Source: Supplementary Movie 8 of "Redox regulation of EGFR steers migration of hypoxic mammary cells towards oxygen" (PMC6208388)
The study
The authors plate human epithelial cells, mainly the immortalised mammary line MCF10A, as a small cluster and lay a glass coverslip over it. The cells are not compressed; they sit under a thin layer of medium, and their own respiration lowers the oxygen available. The authors film how cells move in this setting and test which pathways matter.

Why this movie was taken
It compares single cells at high magnification. Left panel, +C: confined under a coverslip. Right panel, NC: not confined. The red signal is most likely LifeAct-mCherry, which labels filamentous actin, in MCF10A cells; the paper describes such cells but the movie's own caption gives no details. The position of each cell relative to the cluster, and the direction of higher oxygen in the frame, are not stated. The printed clock runs from 0 to 1193 s over 120 frames, about 10 s apart. Scale bar 20 µm.

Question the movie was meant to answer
How do the cell's shape, edges and actin signal behave over about 20 min with and without confinement?

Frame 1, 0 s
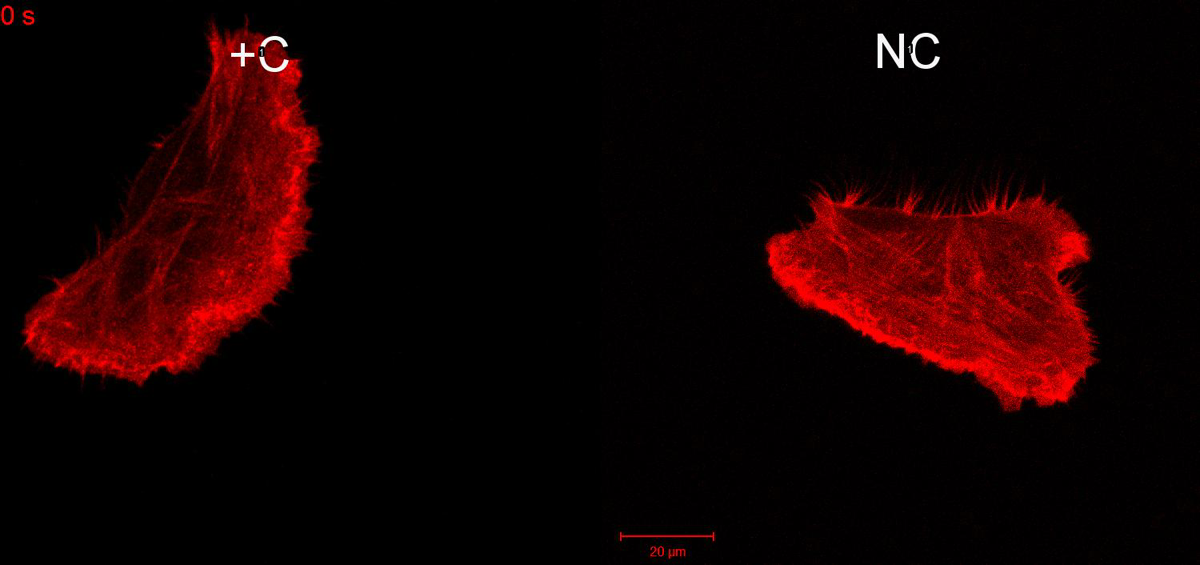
Each cell is a single epithelial cell crawling, or ready to crawl, on a flat surface, and the label, probably LifeAct on filamentous actin, shows the machinery that does it. In migrating cells generally, Arp2/3-branched actin polymerises against the membrane to push out a lamellipodium, adhesions grip the substrate, and myosin II pulls on bundled filaments to draw up the rear. Confinement here means a thin medium layer in which respiration depletes oxygen, so the comparison asks whether that setting changes how protrusion and retraction are organised.

Both cells already look polarised. The confined cell is a crescent with a broad, actin-rich, finely spiked band along its convex side, the likely front, while long bundles resembling stress fibres run near the straighter opposite side, the likely rear. The unconfined cell concentrates actin in a dense rim along one long margin. Its opposite margin is smooth and slightly concave, as expected of a contractile edge under tension between adhesions, and it bears tufts of long thin fibres. These are probably retraction fibres left where membrane withdrew from adhesions, though filopodia would look similar. A separate actin-rich lobe beside a fibre-lined notch suggests it may have more than one protrusive site. One frame cannot show direction or speed.

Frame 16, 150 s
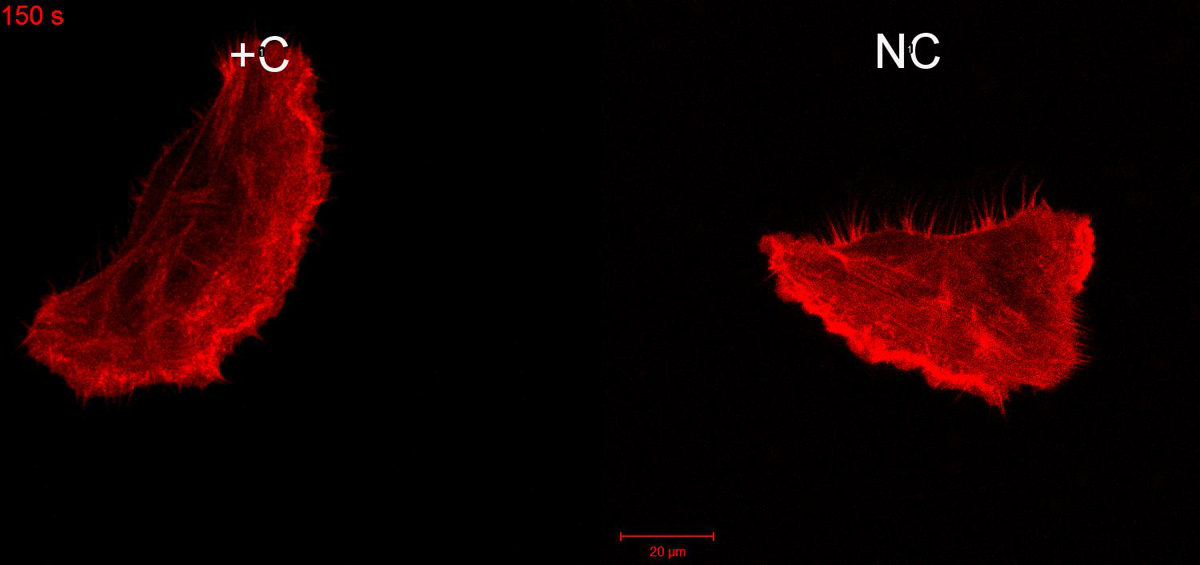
The confined cell already translates as a unit along one front-rear axis. Its convex side advances by roughly 2-5 µm along its length, its actin staying concentrated there, so branched-actin assembly is probably outpacing retrograde flow. The opposite, bundled side is drawn in at the same time, by about 1.5-3 µm. Protrusion gains about half as much area again as retraction gives up, so the cell broadens slightly while it moves.

The unconfined cell pushes out its long actin-rich rim at a similar pace, by about 3-5 µm, but it also remodels at several sites. Its side lobe spreads early and fills much of the neighbouring notch, then holds a dense actin edge, like a second lamellipodium. Meanwhile the corner between these two fronts loses much of its bright rim and draws back by up to about 4 µm, leaving a fringe of fibres, perhaps because protrusion there has stopped. The smooth concave margin, opposite the rim, withdraws by several µm, fastest near one end after 120 s, consistent with myosin tension and adhesion release. The thin fibres remain as the membrane recedes, which strengthens the retraction-fibre reading over filopodia.

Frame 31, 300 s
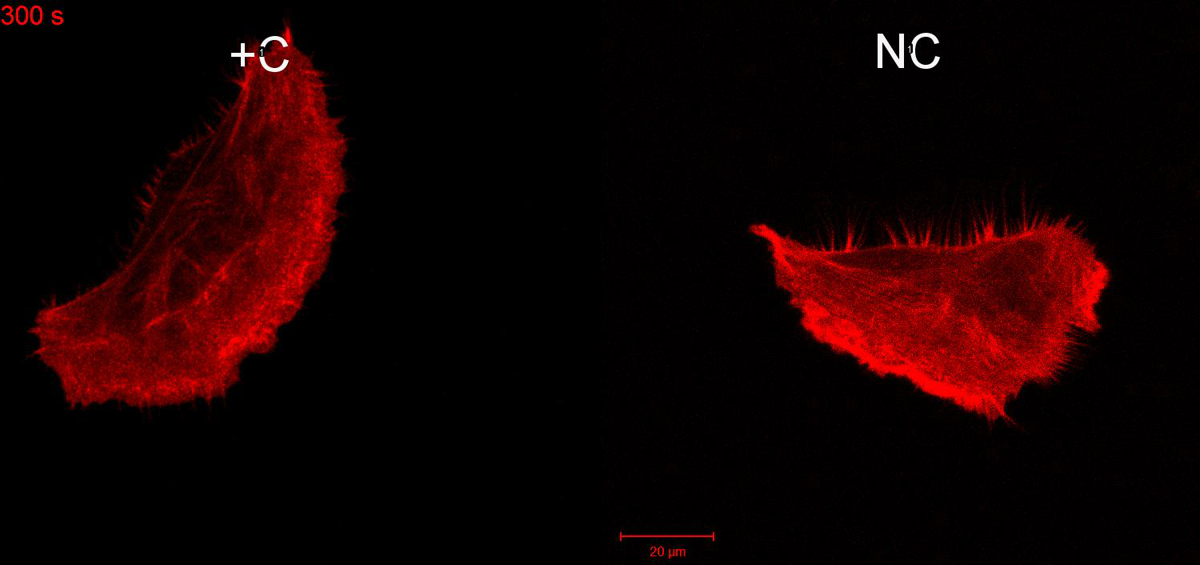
The confined cell keeps extending its single broad front, its convex edge gaining roughly another 2-5 µm, while the bundled rear and left-hand crescent tip draw in by about 1.5-2.5 µm. Protrusion still outpaces retraction, so the cell both translates and spreads. The narrow bright rim at the front has become a deeper actin band, about 5 µm instead of 3.5 µm, perhaps because assembly now extends across a deeper lamellipodium.

The unconfined cell keeps its long rim advancing by another 2-3 µm, but adds local, short-lived protrusions. At the rim's end nearest the fringed corner, a smooth, actin-poor lobe swells out by 180-200 s, fills with actin by 220 s, then collapses to a spiky point. That sequence suits a bleb acquiring a cortex, though a thin lamellipodium that failed to anchor is also possible. The side lobe's dense edge shifts toward the fringed corner, which withdraws several µm. The concave margin also recedes, and the opposite corner narrows into an actin-dense tail whose tip still extends by about 2 µm, so it is probably both adhesive and protrusive while contraction narrows the body behind it.

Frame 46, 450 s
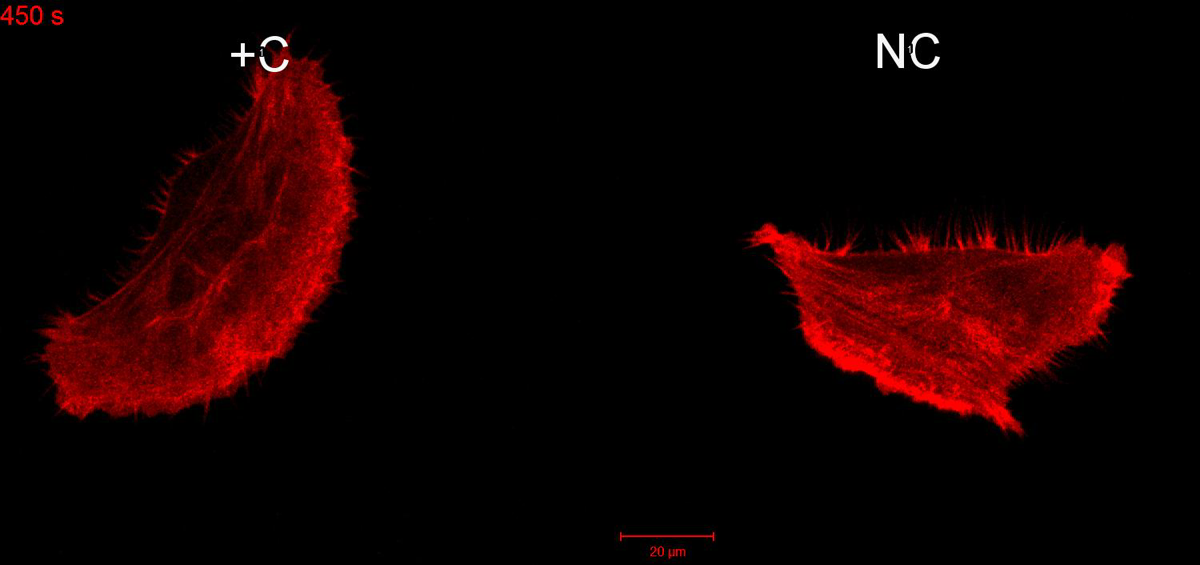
The confined cell continues to translate with its rear following its front. The convex edge gains roughly 1.5-3.5 µm and fills a shallow indentation, so the whole broad margin still protrudes together. The bundled rear and left-hand tip draw in by a similar 1.5-3.5 µm. Retraction now gives up almost as much area as protrusion gains, so spreading slows: contraction is probably coming into balance with actin assembly, while the crescent shape persists.

The unconfined cell is pulled toward competing fronts. Its side lobe pushes out about 5 µm, and the dense actin edge, after its earlier shift toward the fringed corner, now moves to the opposite end, near the concave margin. The long rim advances by about 2-3 µm. Between them, the fringed flank recedes and leaves the corner as a thin spike. The concave margin flattens as its lobe-side half withdraws, consistent with tension between fronts. The opposite tail also remains active: its tip flares into an actin-rich fan from 320 s, then shrinks. The bundles look clearer from 400 s, but image noise drops then too.

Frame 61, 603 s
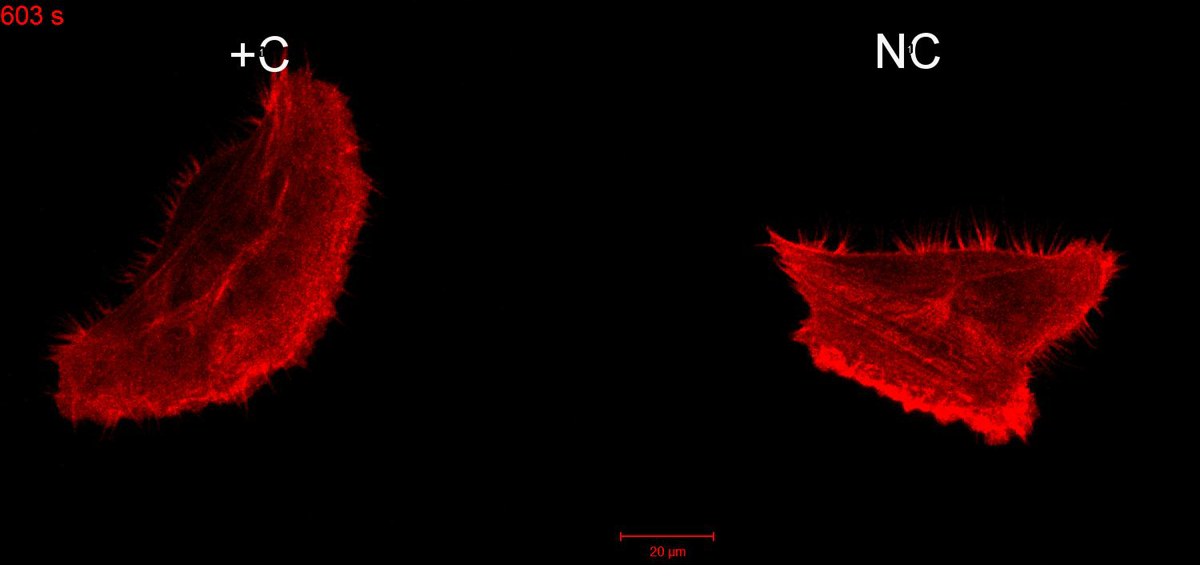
The confined cell's protrusion and retraction now balance, so it crawls with almost constant area and its crescent shape kept. Its convex front gains about 2-4 µm, while both crescent tips and the bundled rear draw in by roughly 1.5-4 µm. A long bundle lying mid-cell, parallel to the front, barely shifts over the substrate while both edges move, as expected if the lamella's actin is coupled to adhesions and the cell passes over it. Fine fibres stay along the withdrawing rear, probably at lingering adhesions.

The unconfined cell reassigns its protrusive effort instead. The thin corner spike, which looked spent, sprouts a small lamella from 480 s, broadens into a fan by 520-550 s and ends as a dense actin rim continuous with the long front, which itself gains about 2 µm. Meanwhile the side lobe loses its dense actin patch, mostly after 550 s, and recedes by about 2 µm; the tail fan also collapses and retracts about 3-4 µm. The fronts may compete for shared actin or Rac activity, though local adhesion turnover could also explain the switch. Bundles parallel to the long rim sharpen, while the concave margin barely moves.

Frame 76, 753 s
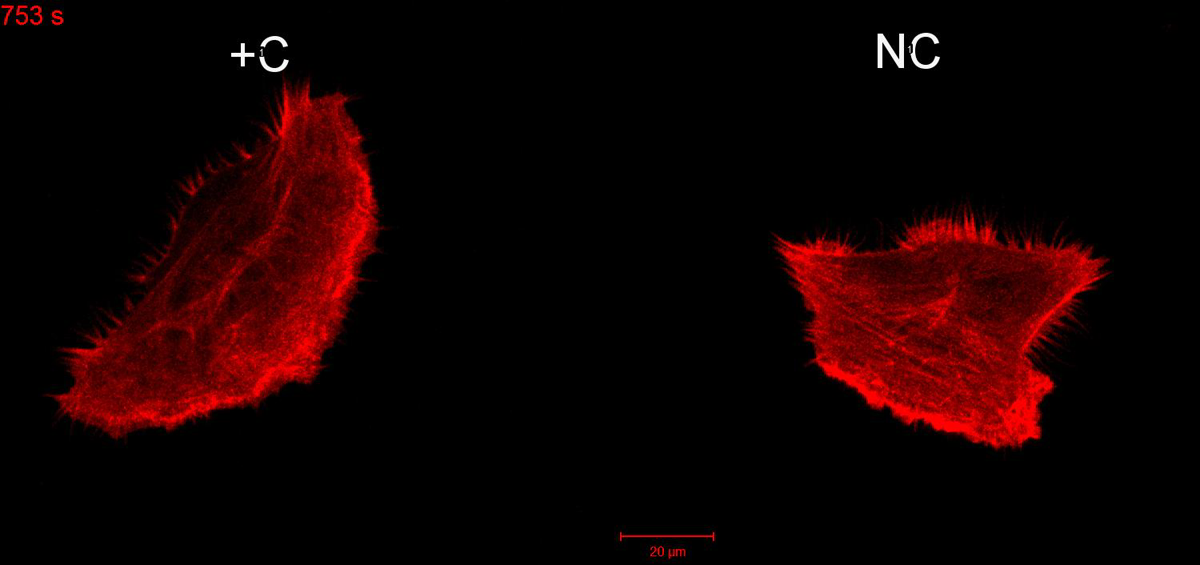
The unconfined cell swaps the roles of two margins. Its side lobe, once a protrusive front, narrows to a point and withdraws about 3-5 µm along its flank, which becomes a smooth, bundle-lined concave edge with trailing fibres, as myosin tension would produce. Conversely, the smooth margin that had been withdrawing starts protruding: from about 640-660 s actin fills the gaps between its fibres midway along, in two patches that merge by about 710 s, and by 753 s a spiky fan stands about 4 µm out. Branched assembly has probably restarted there, perhaps using old fibres as adhesive tracks, though new filopodia could contribute. The corner front also spreads about 3-5 µm sideways into the notch, and the long rim still gains 2-3 µm, except near the tail, where the flank draws in slightly.

The confined cell keeps translating. Its convex edge gains up to about 3-5 µm and its actin rim brightens relative to the cell interior, while the rear and tips follow; the left-hand tip tapers and the upper one withdraws several µm. Its front-rear axis persists, whereas the unconfined cell still redistributes protrusion.

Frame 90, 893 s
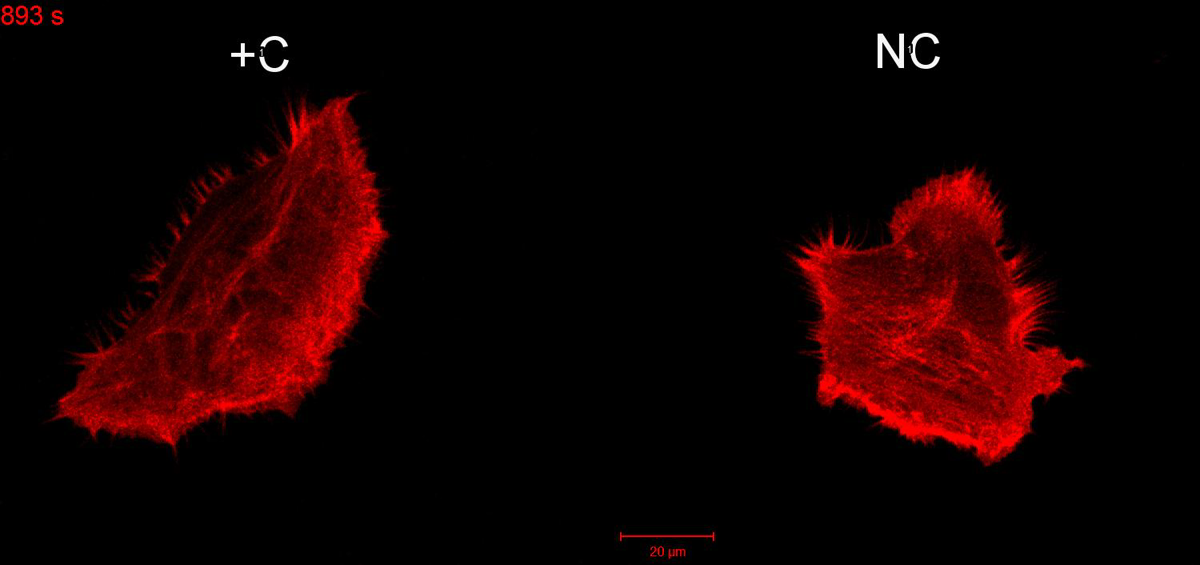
The unconfined cell now commits strongly to the margin that restarted protrusion. The fan there grows steadily, standing about 8-9 µm farther out, and by 873-893 s the less actin-rich cell body extends in behind its dense, ribbed edge. That suggests a lamellipodium that has gained adhesion rather than a cluster of filopodia, although the ribs may include filopodial bundles. A second, smaller lamella fills in between fibres beside the tail on the same margin, but it is gone by about 890 s as the tail corner withdraws several µm. Meanwhile the side lobe collapses by more than 10 µm, fastest after 800 s, leaving a spiky flank. Adhesion release under myosin tension probably drives both withdrawals. The corner front pushes a lobe into the notch until about 840 s, then narrows it to a point. The long rim still protrudes by about 2-3 µm, so opposing fronts pull the body into a new outline.

The confined cell keeps its single broad front, but advances unevenly: one lower bulge gains about 5 µm while neighbouring parts gain 1-3 µm and the uppermost part barely moves, leaving a scalloped edge. The rear follows by about 1.5-3 µm and the upper tip sharpens, so polarity persists.

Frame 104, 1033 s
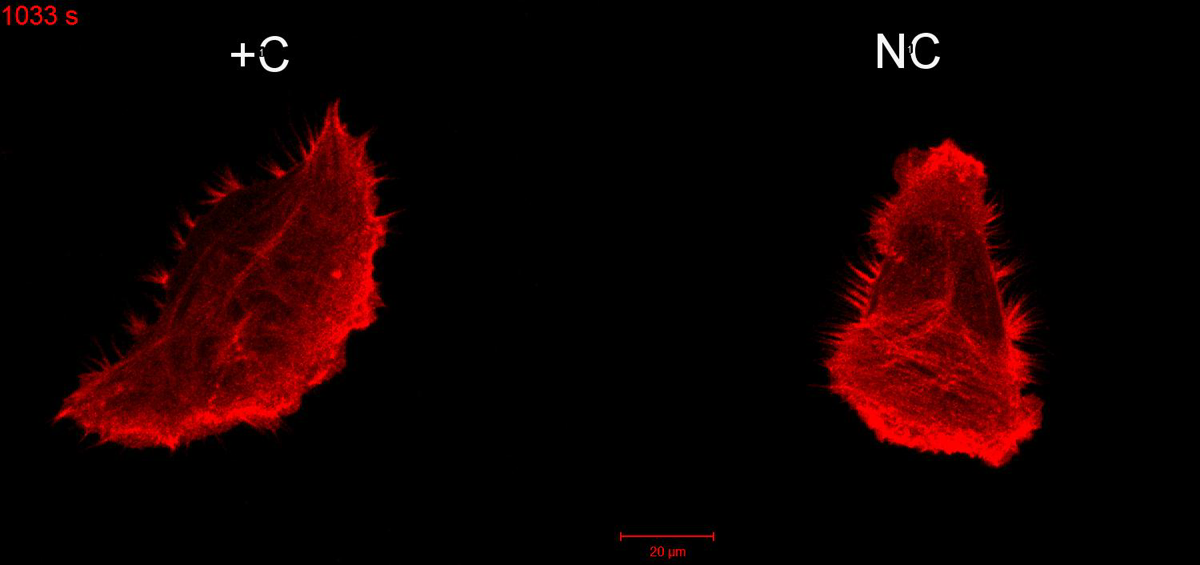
The unconfined cell reduces its competing sites to two opposing fronts and stretches between them. The old tail corner lets go and retracts by more than 10 µm, leaving an oblique flank lined with trailing fibres, while the pointed lobe from the corner front is drawn in by about 12 µm. Both losses fit adhesion release under myosin tension, with tension between the fronts probably straightening the flanks. The fan advances about 6 µm and narrows, and the long rim gains about 2-3 µm centrally, so this is elongation more than whole-cell migration. New sites still appear: a small lobe at the corner of the long rim from about 983 s, and a smooth, actin-poor bulge beside the fan's tip by 1013 s, perhaps a bleb or thin ruffle.

The confined cell fills recesses along its scalloped front, gaining about 3 µm there while an upper part stalls and the edge slips back slightly in places. Its rear draws in by about 1.5-3.5 µm, giving up clearly more area than the front gains, so contraction now leads and the cell shrinks slightly. Its upper tip sharpens, so one axis persists despite uneven protrusion.

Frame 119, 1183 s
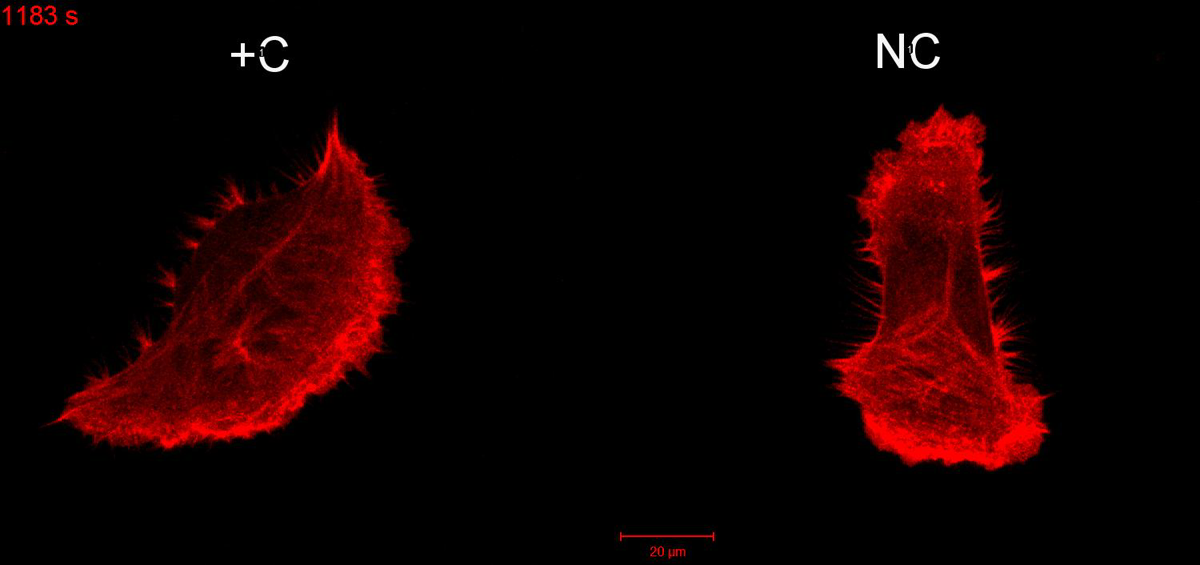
The confined cell evens out its single front. The upper part that had stalled now leads, gaining about 4-5 µm mostly after 1100 s, and the scallops merge into a smoother convex edge with a broad actin band. The adjoining rear draws in by several µm and the upper tip tapers to a dense, bundled spike, so contraction again follows protrusion along one persistent axis.

The unconfined cell stretches further between its two fronts. The fan extends about 7 µm in uneven steps and broadens, while the long rim gains about 1-2 µm. The fan's smooth, actin-poor bulge fills with actin by about 1083 s and joins it, favouring a thin lamella over a bleb, though not excluding one. The body between the fronts narrows by up to about 10 µm where it was widest, leaving a neck about 25 µm across between fibre-lined flanks, probably under myosin tension. Local instability continues: the rim's corner lobe shrinks to a spike by 1083-1103 s, then swells out again from 1113 s, the rim's other end draws in, leaving a point, and the fan's flank widens from about 1130 s into a new lobe that is actin-rich by about 1173 s.

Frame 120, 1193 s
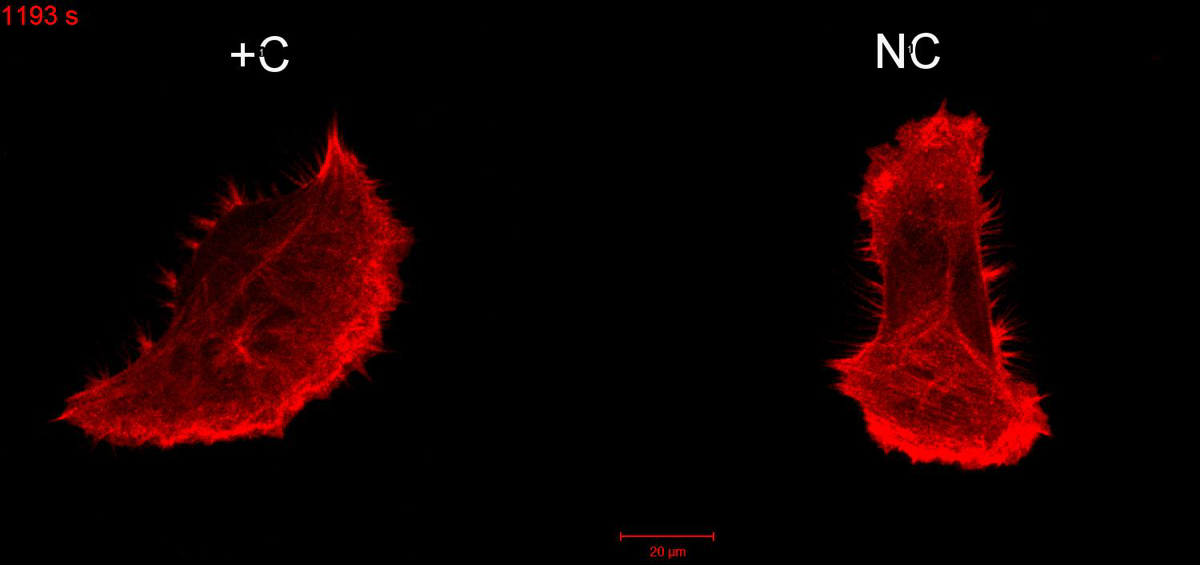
Neither cell changes its organisation in these last 10 s; most edge shifts are 1 µm or less, close to frame-to-frame flicker. The confined cell keeps its actin-rich convex front and bundled rear, while the unconfined cell stays stretched between its fan and its dense rim. The fibres along its narrowed waist hardly move, so the flanks are probably still held by adhesions while myosin tension acts on them. Lamellipodia and contractile edges in these cells evidently reorganise over tens of seconds to minutes.

Across the 20 min, each cell kept one long front advancing at about 1 µm/min. In the confined cell the opposite margin followed throughout, so its centre moved about 22 µm nearly straight with the crescent largely kept. In the unconfined cell the margin opposite the rim withdrew for only about 400 s, stalled, then became a front itself, and other protrusions were started and abandoned, so its centre ended only about 6 µm from where it began and the cell elongated. Both seem to use the same machinery; what differs most is whether the rest of the perimeter stays a rear. One cell per condition cannot show that low oxygen causes this, and any Rac or adhesion mechanism remains a guess here.

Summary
Each cell crawls by assembling actin behind its leading membrane, gripping the surface and probably pulling in other margins with myosin; neither adhesions nor myosin is labelled.

The confined cell protrudes along one broad, convex, actin-rich front, and its bundled rear follows from the start. The front gains roughly 22-25 µm overall, the rear draws in by about 13-25 µm, and the cell's centre moves about 22 µm at a nearly steady rate. Protrusion gains more area than retraction gives up until about 450 s, the two balance by 600 s, and retraction dominates around 1033 s. A mid-cell bundle stays almost in place as both edges pass over the substrate. The front becomes scalloped around 893 s, then smooths by 1183 s. The upper tip tapers to a bundled spike, so the crescent is modified but its axis persists.

The unconfined cell also has one lasting front: its long, dense rim advances about 20 µm, at a similar 1 µm/min. Its opposite margin withdraws at first, then stalls after about 400 s, and other sites keep changing. A side lobe advances until about 520 s, then collapses by 893 s. A spent corner spike restarts after 480 s. From about 650 s the fibre-lined margin becomes a fan. By 1033 s the tail corner has let go, and by 1193 s the cell is stretched between opposing fronts, its long axis turned by about 70-80° and its centre displaced only about 6 µm.

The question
The confined cell keeps one coherent, moderately spiky protrusive edge with an actin band mostly 4-6 µm deep, and creeps forward with a bundled, fibre-trailing rear (0, 300, 753 and 1193 s). The unconfined cell concentrates actin in a narrower, denser rim, mostly 3-4 µm deep, and in short-lived lobes; it turns its retracting margin into a second front (753 s) and elongates (1033 and 1193 s). The fronts advance at similar speeds; the difference is that the confined cell keeps a single rear. The movie clearly describes shape, edges and actin in these two cells, but answers the comparison between conditions only partly: there is one cell per condition, and different expression levels could affect actin brightness. MCF10A cells are reported elsewhere to migrate toward higher oxygen (PMC9667613), but this movie cannot show whether oxygen is the cause, or whether the confined cell's axis points toward higher oxygen.

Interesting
First, the unconfined cell rebuilds a front on a retracting margin while its first front keeps advancing, actin filling in between old fibres from about 650 s. In neutrophils, protrusion raises membrane tension that restrains secondary fronts (PMC4900667); such restraint may be weak or local here. The fibres may preserve adhesive sites that guide re-protrusion. The reversal is clear; both explanations are guesses. Paxillin imaging, membrane-tension and Rac sensors, and cutting fibres with a laser would test them.

Second, smooth, actin-poor swellings recur in the unconfined cell (near 200 s, 983-1003 s and 1013-1083 s) and fill with actin within roughly 20-70 s. Some collapse and one joins the fan. They could be blebs gaining a cortex or thin lamellae whose survival depends on adhesion. I am unsure which. A membrane marker, three-dimensional imaging and myosin inhibition would separate them.

Third, the confined front's actin band fluctuates in depth: averaged along the front it deepens from about 3.5 µm at 150 s to 6 µm near 350-400 s, narrows to about 4-4.5 µm by 550-650 s and deepens again to about 6 µm at 800-900 s, with different parts of the front out of step. Assembly or retrograde flow may fluctuate while polarity holds. I am moderately sure of the change, less so of its cause, since focus could contribute. Speckle imaging of flow and Arp2/3 labelling in many cells, at controlled oxygen, would test it.

